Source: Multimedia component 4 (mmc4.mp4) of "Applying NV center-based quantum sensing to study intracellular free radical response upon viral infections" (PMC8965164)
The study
The authors use fluorescent nanodiamonds as magnetic sensors to measure free radicals in baby hamster kidney-21 (BHK-21) cells given Semliki Forest virus (SFV). Separately, they film fluorescently labelled virus, alone or coupled to nanodiamonds, to time its entry into cells.

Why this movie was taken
It appears to belong to the virus-entry imaging. SFV is labelled with the membrane dye DiO, which self-quenches when concentrated and brightens when diluted into another membrane. The file has no descriptive caption or printed label. From the file order and the frames it is most likely the control with DiO-SFV in an empty dish without cells, but an NH4Cl-treated, untreated or nanodiamond-coupled sample cannot be excluded. Single panel; the colours look like an intensity scale, but no key is given. The methods state one frame per 5 s for 25 min; the playback rate and whether this file covers the whole recording are unknown. No clock or scale bar is known.

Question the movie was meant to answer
Does the DiO fluorescence of individual particles change during repeated imaging, and if so, when and how?

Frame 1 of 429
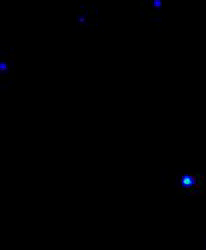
The system is Semliki Forest virus, a small enveloped alphavirus of about 70 nm. Its lipid bilayer, taken from the host cell, surrounds the nucleocapsid and carries E1/E2 spikes. DiO sits in that bilayer, so each spot reports viral membrane rather than genome or capsid. From other work, SFV enters by clathrin-mediated endocytosis. Mild endosomal acid then frees E1 from E2, and E1 inserts into the endosomal membrane and fuses the two bilayers. Crowded DiO would spread into the larger membrane and brighten as quenching is relieved.

If this is the cell-free control, the particles have neither a target membrane nor an acid trigger, so fusion should not occur. The experiment then asks what repeated illumination alone does to DiO: steady signal, gradual photobleaching, or some brightening that could be mistaken for fusion.

At the start, four separate particles fluoresce on an otherwise dark field, one much more strongly than the others. No cell outline is visible, which fits an empty dish but cannot prove it, since unlabelled cells would also be dark. The bright particle probably carries more DiO, is a small cluster of virions, or is less quenched; better focus could also contribute. One frame gives only a baseline, not evidence of dequenching.

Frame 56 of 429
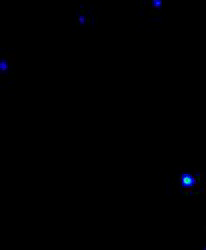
The virions stay put and brighten slightly together, which looks unlike fusion. All four particles hold their places apart from a small jitter they share. A free 70 nm virion in water would diffuse several micrometres within seconds, so these are almost certainly adsorbed to a surface. The lack of any directed runs also argues against transport in endosomes. Both points fit virus stuck to an empty dish, although virus held still on an unseen cell would look similar.

The displayed DiO signal of the strongest particle climbs by roughly a fifth, mostly before frame 43, and then levels off. The upper-edge particle gains about as much, the side-edge particle gains less, and the faintest fluctuates most. Fusion should give each virion its own sharp rise at its own moment, so this gradual, shared gain more probably reflects focus or excitation settling. Illumination reaches every particle, though, so bleaching of some crowded DiO could also relieve quenching in all of them at once. There is no net photobleaching yet.

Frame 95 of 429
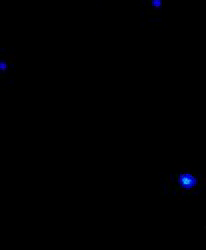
The virions keep most of their DiO, but its light is now being spread out, and none shows the rise that fusion should give. The displayed signal holds until about frame 78. The strongest particle's core then weakens while its spot widens, covering about 40% more area by frame 95 than at frame 56, yet its total signal stays almost the same. Photobleaching would lower the total, and DiO diluting into a neighbouring membrane should raise it, so focus drift is the simplest cause.

The faintest particle dims from about frame 82 and drops below detection by frame 95, without moving. It lies close to the level below which the display shows pure black, so slight defocus is enough to hide it; release into the medium is possible but not needed. The side-edge particle also dims by about a fifth, and the upper-edge particle changes little. This partial sharing again points to optics more than to any one virion's membrane.

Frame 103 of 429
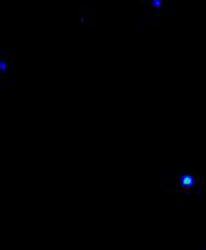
The virions have most likely kept their DiO, and the recent dimming is largely optical. The strongest particle's core is slightly weaker and its spot wider still at frame 99. Then, in the next image, at frame 103, its spot contracts by more than a third in area and its core brightens. In that same image a very faint particle reappears in the place of the one lost by frame 95, and the upper-edge and side-edge particles strengthen a little.

Separate virions have no reason to change membrane dye together, so a return to better focus is the simplest explanation. Fusion fits poorly: spreading DiO could raise the signal, but it should not shrink the spot or synchronise separate particles. Bleached dye would not recover like this either, and a detached virion would not come back to the same spot.

The strongest particle's total signal falls by about a seventh as its spot tightens. Much of that was broad out-of-focus light, so some bleaching is possible but not shown. The virions remain in place, with no sign of transport.

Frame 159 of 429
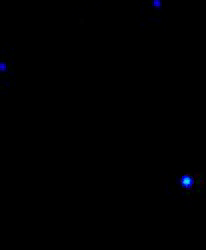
The virions hold their DiO signal for most of this interval, then all four dim together, so again nothing marks fusion in any one of them. The faintest particle is back clearly at frame 108 in its old place and stays visible to about frame 141, so its earlier disappearance was neither detachment nor complete bleaching. The strongest particle widens slightly between 116 and 129 and is compact again at 133, a small repeat of the earlier focus change.

At frame 142, within one image, the strongest particle loses about a fifth of its signal, the side-edge particle about as much and the upper-edge particle about a third, while the faintest falls below detection. Gradual dye destruction would not strike every virion in one step. The spots do not widen this time, so the cause may be focus moving the other way, or weaker excitation.

The three stronger particles then regain part of the loss by frame 159, which bleached dye could not do. The faintest has not returned. The virions remain fixed, as expected for virus adsorbed to a surface.

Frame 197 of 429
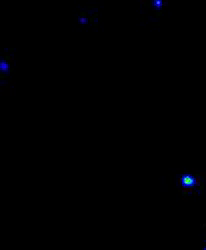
The virions regain DiO signal together, so the dimming at frames 140 to 159 was mostly reversible and photobleaching cannot be its main cause. The strongest particle is still weak at frame 165, rises by frame 172, dips slightly at 178, then brightens further through 197. The faintest particle reappears at its old place by frame 172 and strengthens, and the particle near the upper edge gains a brighter core late in the interval.

Fusion would occur at its own moment in each virion, so a shared rise after a shared fall again points to slow focus drift. All the particles also shift slightly in the same direction by frame 197, as expected if the dish moved under surface-bound virus rather than virions being carried separately by endosomes.

One alternative remains: bleaching some crowded DiO could relieve quenching in the rest and brighten particles without fusion. It would not easily explain the repeated loss and recovery, but could add to this rise.

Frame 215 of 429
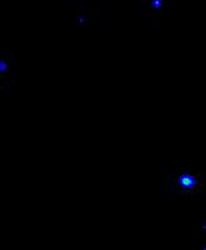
The virions show the same kind of change as around frames 82 to 99: light spreads without new signal, which favours focus drift over any change in the viral membrane. The strongest particle's core eases from frame 206, and its spot widens in the images at 210 and 215 while its total signal stays about level. The faintest particle dims over the same images, and the side-edge particle loses about a fifth of its signal. The upper-edge particle keeps its bright centre, so the loss is not uniform; a slight tilt of the dish or differing heights could explain that, as could some bleaching in the weaker particles.

DiO escaping into a neighbouring membrane could also widen the strongest spot, but fusion should raise its total signal, and no surge appears.

Very faint spots at the field edge nearest the strongest particle are clearer here. Such spots have been seen on and off since about frame 26, and they tend to show when the four main particles are bright, whatever the small shifts of the field. They are therefore probably further adsorbed virus near the detection limit, not virus newly landing or being transported.

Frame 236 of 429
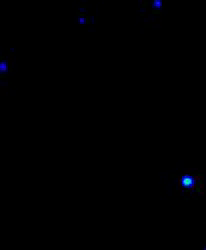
The virions still show no sign of fusion, and the widening at frames 210 to 215 proves temporary. In the next image, at frame 219, the strongest particle loses its broad rim and about a fifth of its total signal while keeping its peak. It then stays compact and nearly steady through frame 236. Dye that had spread into a neighbouring membrane would not draw back into a virion, so the widening was almost certainly optical.

The upper-edge particle loses its bright centre in that same image and has not regained it, and the faintest almost vanishes; only the side-edge particle is unchanged. A loss shared by three separate virions in one step fits a focus change better than bleaching, and differing heights could spare the fourth. The faintest stays weak until 232 and strengthens sharply at 236, as the side-edge particle also gains a little. That return shows that much of its dye survives.

All four remain fixed to the surface, sharing only small jitter. The faint spots at the nearby field edge dim with the main particles and one is partly back by 236, as expected for adsorbed virus at the detection limit.

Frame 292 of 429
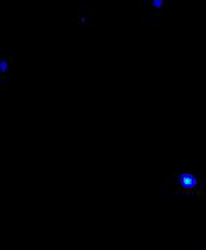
The virions keep their DiO, still without a fusion signature. The strongest particle's core brightens by frame 245 and stays high to about 283. Its spot then widens through 287 and is broadest at 292, when the core weakens, but its total signal hardly changes over those images. Dye diluting into a larger membrane should raise the total, and similar broadening has already reversed, so defocus remains the likeliest cause.

The upper-edge particle regains its bright centre from about frame 253 to 287 and loses it at 292. That recovery makes bleaching an unlikely main cause of its earlier dimming. The side-edge particle stays nearly steady.

The faintest particle is weak from 240 to 257, strengthens from 262 and peaks at 279, brighter than at any earlier time in the movie. It falls back at 283 and is almost gone at 292, as the strongest core weakens. A virion whose small dye load had been bleached could not reach a new high this late, so its fading more probably reflects focus acting on a signal near the display floor. None of the virions moves independently.

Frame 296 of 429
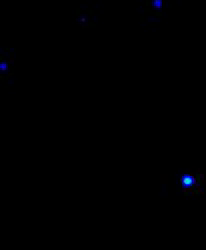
The virions show no change that can be assigned to their membranes. Frames 292 to 295 repeat a single image, so their constancy says nothing about the virus; the next image comes at 296. There the strongest particle's spot contracts by about a third in area, its core becomes rounder and slightly brighter, and its total signal falls by about a fifth. The side-edge particle becomes more compact and loses about a third of its signal. DiO that had entered another membrane would not return to a virion, so the broadening at 292 was not fusion.

Spreading over several images followed by contraction within one is what happened up to frames 103 and 219. Focus drifting slowly and then being reset would produce this in all the particles, though the reset itself is a guess.

The faintest particle is no different from 292 and remains barely detectable. It sits so near the display floor that two images cannot separate bleaching from focus. All four particles stay in place, consistent with surface-bound virus.

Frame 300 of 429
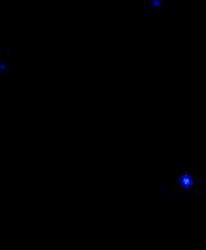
The virions lose visible DiO signal together, which argues against a membrane event in any one of them. Between two consecutive images, at 296 and 300, the strongest particle loses about a third or more of its displayed signal and nearly all of its bright core. The side-edge and upper-edge particles lose about half or more, and the faintest falls below detection. Fusion should brighten a virion at its own moment, and photobleaching should remove dye gradually, so neither explains a shared loss within one image.

The visible particles also shift slightly the same way, as expected if the dish moved under adsorbed virus, and a small change in height at that moment would dim them all. The strongest spot does not widen, as it also did not in the shared drop at frame 142, so focus moving to its other side, or less excitation light, would fit. The dimmer particles seem to lose the larger share, probably because the display hides whatever falls below its floor; their disappearance is therefore poor evidence of lost dye. Recovery would exclude lasting dye loss as the main cause.

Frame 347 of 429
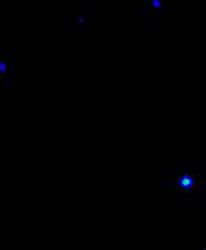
The virions regain DiO signal together, so the shared drop at frame 300 was not lasting dye loss. The strongest particle climbs gradually from its low at 300, gaining about a third of displayed brightness by 322 and most of the rest by 347. The side-edge and upper-edge particles rise alongside it, also starting early. The faintest particle, undetectable since 300, is barely traceable at 339 and faint but distinct at 347, in its old place. Bleached DiO would not return, so the faintest particle's weakness around 292 to 300 was not destruction of a small dye load.

Taken alone, the strongest particle's rise could look like dequenching, but four separate virions are unlikely to fuse in step, and its spot brightens without enlarging much. The rise is spread over twelve images, which fits slow refocusing or recovering excitation light. Relief of quenching by partial bleaching would also be gradual and shared and could add a little, but it would not explain the sudden fall beforehand. The virions remain fixed to the surface, sharing only a slight shift.

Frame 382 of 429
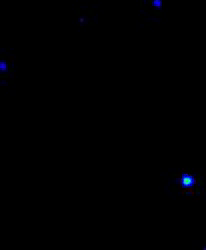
The virions go on recovering their DiO signal slowly, without fusing or clearly bleaching. The strongest particle gains a little under a fifth between frames 347 and 382, unevenly from image to image, and its spot does not enlarge. By 382 it is back to about the level it had at frames 26 to 73. The side-edge particle gains slightly. The upper-edge particle brightens briefly near 369, and the faintest strengthens at 364 and then weakens again, still in its old place.

A rise that returns to the old level suggests that focus or excitation is settling back. Relief of quenching by partial bleaching could carry a particle beyond its former level, and that is not seen, though a small gain balanced by dye loss would be hard to see. That all four particles remain visible this late suggests that repeated illumination has destroyed little of their dye.

The particles share only slight jitter, as expected for virus stuck to a dish. This fits virus with no membrane to fuse with, but does not prove that cells are absent.

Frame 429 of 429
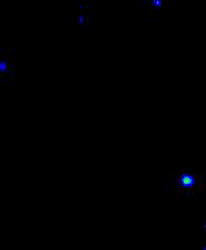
The virions reach the end of the movie still carrying readily detectable DiO, with no fusion signature in any of them. The strongest particle keeps its high core and compact spot from frame 382 to 429, varying only within flicker, and the side-edge particle is steady. The upper-edge particle shows a brighter centre in most frames from 405. The faintest fluctuates but never disappears, and at 429 it is clearer than at 382. Its persistence weighs further against substantial bleaching.

The upper-edge gain is small and has come and gone before, so focus or slight relief of quenching could explain it. A very faint spot near the strongest particle's field edge appears intermittently, probably adsorbed virus at the detection limit.

Over the whole movie, DiO signal rose and fell reversibly, often in several virions together, without progressive loss or independent movement. That fits surface-bound virus without fusion, as in a cell-free control. An NH4Cl-treated sample, where acid-triggered fusion is blocked, could look similar.

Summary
SFV carries self-quenching DiO in its envelope. In other work SFV enters by clathrin-mediated endocytosis, and endosomal acid triggers fusion through E1/E2 (PMC5025721); dye dilution should then brighten the particle. Here four separate particles hold their places throughout, sharing only jitter much smaller than the strongest spot, so they are probably adsorbed to a surface.

Their DiO signal fluctuates reversibly and largely in step. It rises slightly over about the first 40 frames. The strongest spot widens with little change in total signal up to frames 99, 129, 215 and 292, and contracts again within one image at 103, 133, 219 and 296. All four dim without widening at 142, recovering by about 180 to 197, and more deeply at 300. They recover gradually by about 347 to 382 and hold to 429.

Slow focus drift with occasional resets, or changing excitation, explains this best; no record of either is in the file. The file shows only about 101 separate images, each repeated for four or five frames. At 5 s each they would span about 8 min; filling 25 min would need about 15 s each. Real times are therefore uncertain.

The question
Mostly answered at the level of displayed signal. Individual particles' DiO signal does change, but up and down and mostly together. From frame 386 to the end, the three stronger particles average within about 3% of their level at frames 18 to 60, so repeated imaging caused no large, lasting bleaching and no lasting brightening beyond the small early rise. Bleaching balanced by relief of quenching cannot be excluded, and the intensity scale has no key.

No particle shows a fusion-like rise. Another movie of the same study (multimedia component 2) shows what one could look like: moving particles converge, and the spot climbs from the lower part of what looks like the same intensity scale to its top and stays there. The present movie fits a cell-free control, but cannot exclude NH4Cl-treated virus held still on cells.

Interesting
1. The particles differ greatly in DiO signal from frame 1. The strongest could be a cluster, carry more dye, or be less quenched. The difference is clear; its cause is uncertain. Imaging a second label on capsid or spikes, or electron microscopy of the same spots, would count virions. Detergent would show how quenched each one is.

2. The small shared rise over about the first 40 frames could mean that bleaching some crowded DiO relieves quenching in the rest, imitating weak fusion. It would act on all particles at once, so sharing does not rule it out. Confidence is low, because focus varied and the signal later returns to the same level without passing it. Varying light dose and dye load with focus locked, beside an unquenched fixed-intensity bead, would test this.

3. The faintest particle vanishes and returns repeatedly (gone at 95–99, 142–163 and 300–334) and is brightest at 279. Its losses follow those of the other particles, and the background is pure black, so a display floor probably turns small dips into disappearances. If so, counts of virions lost or gained in such movies would mislead. Confidence is fairly high; the raw, unscaled images would settle it.

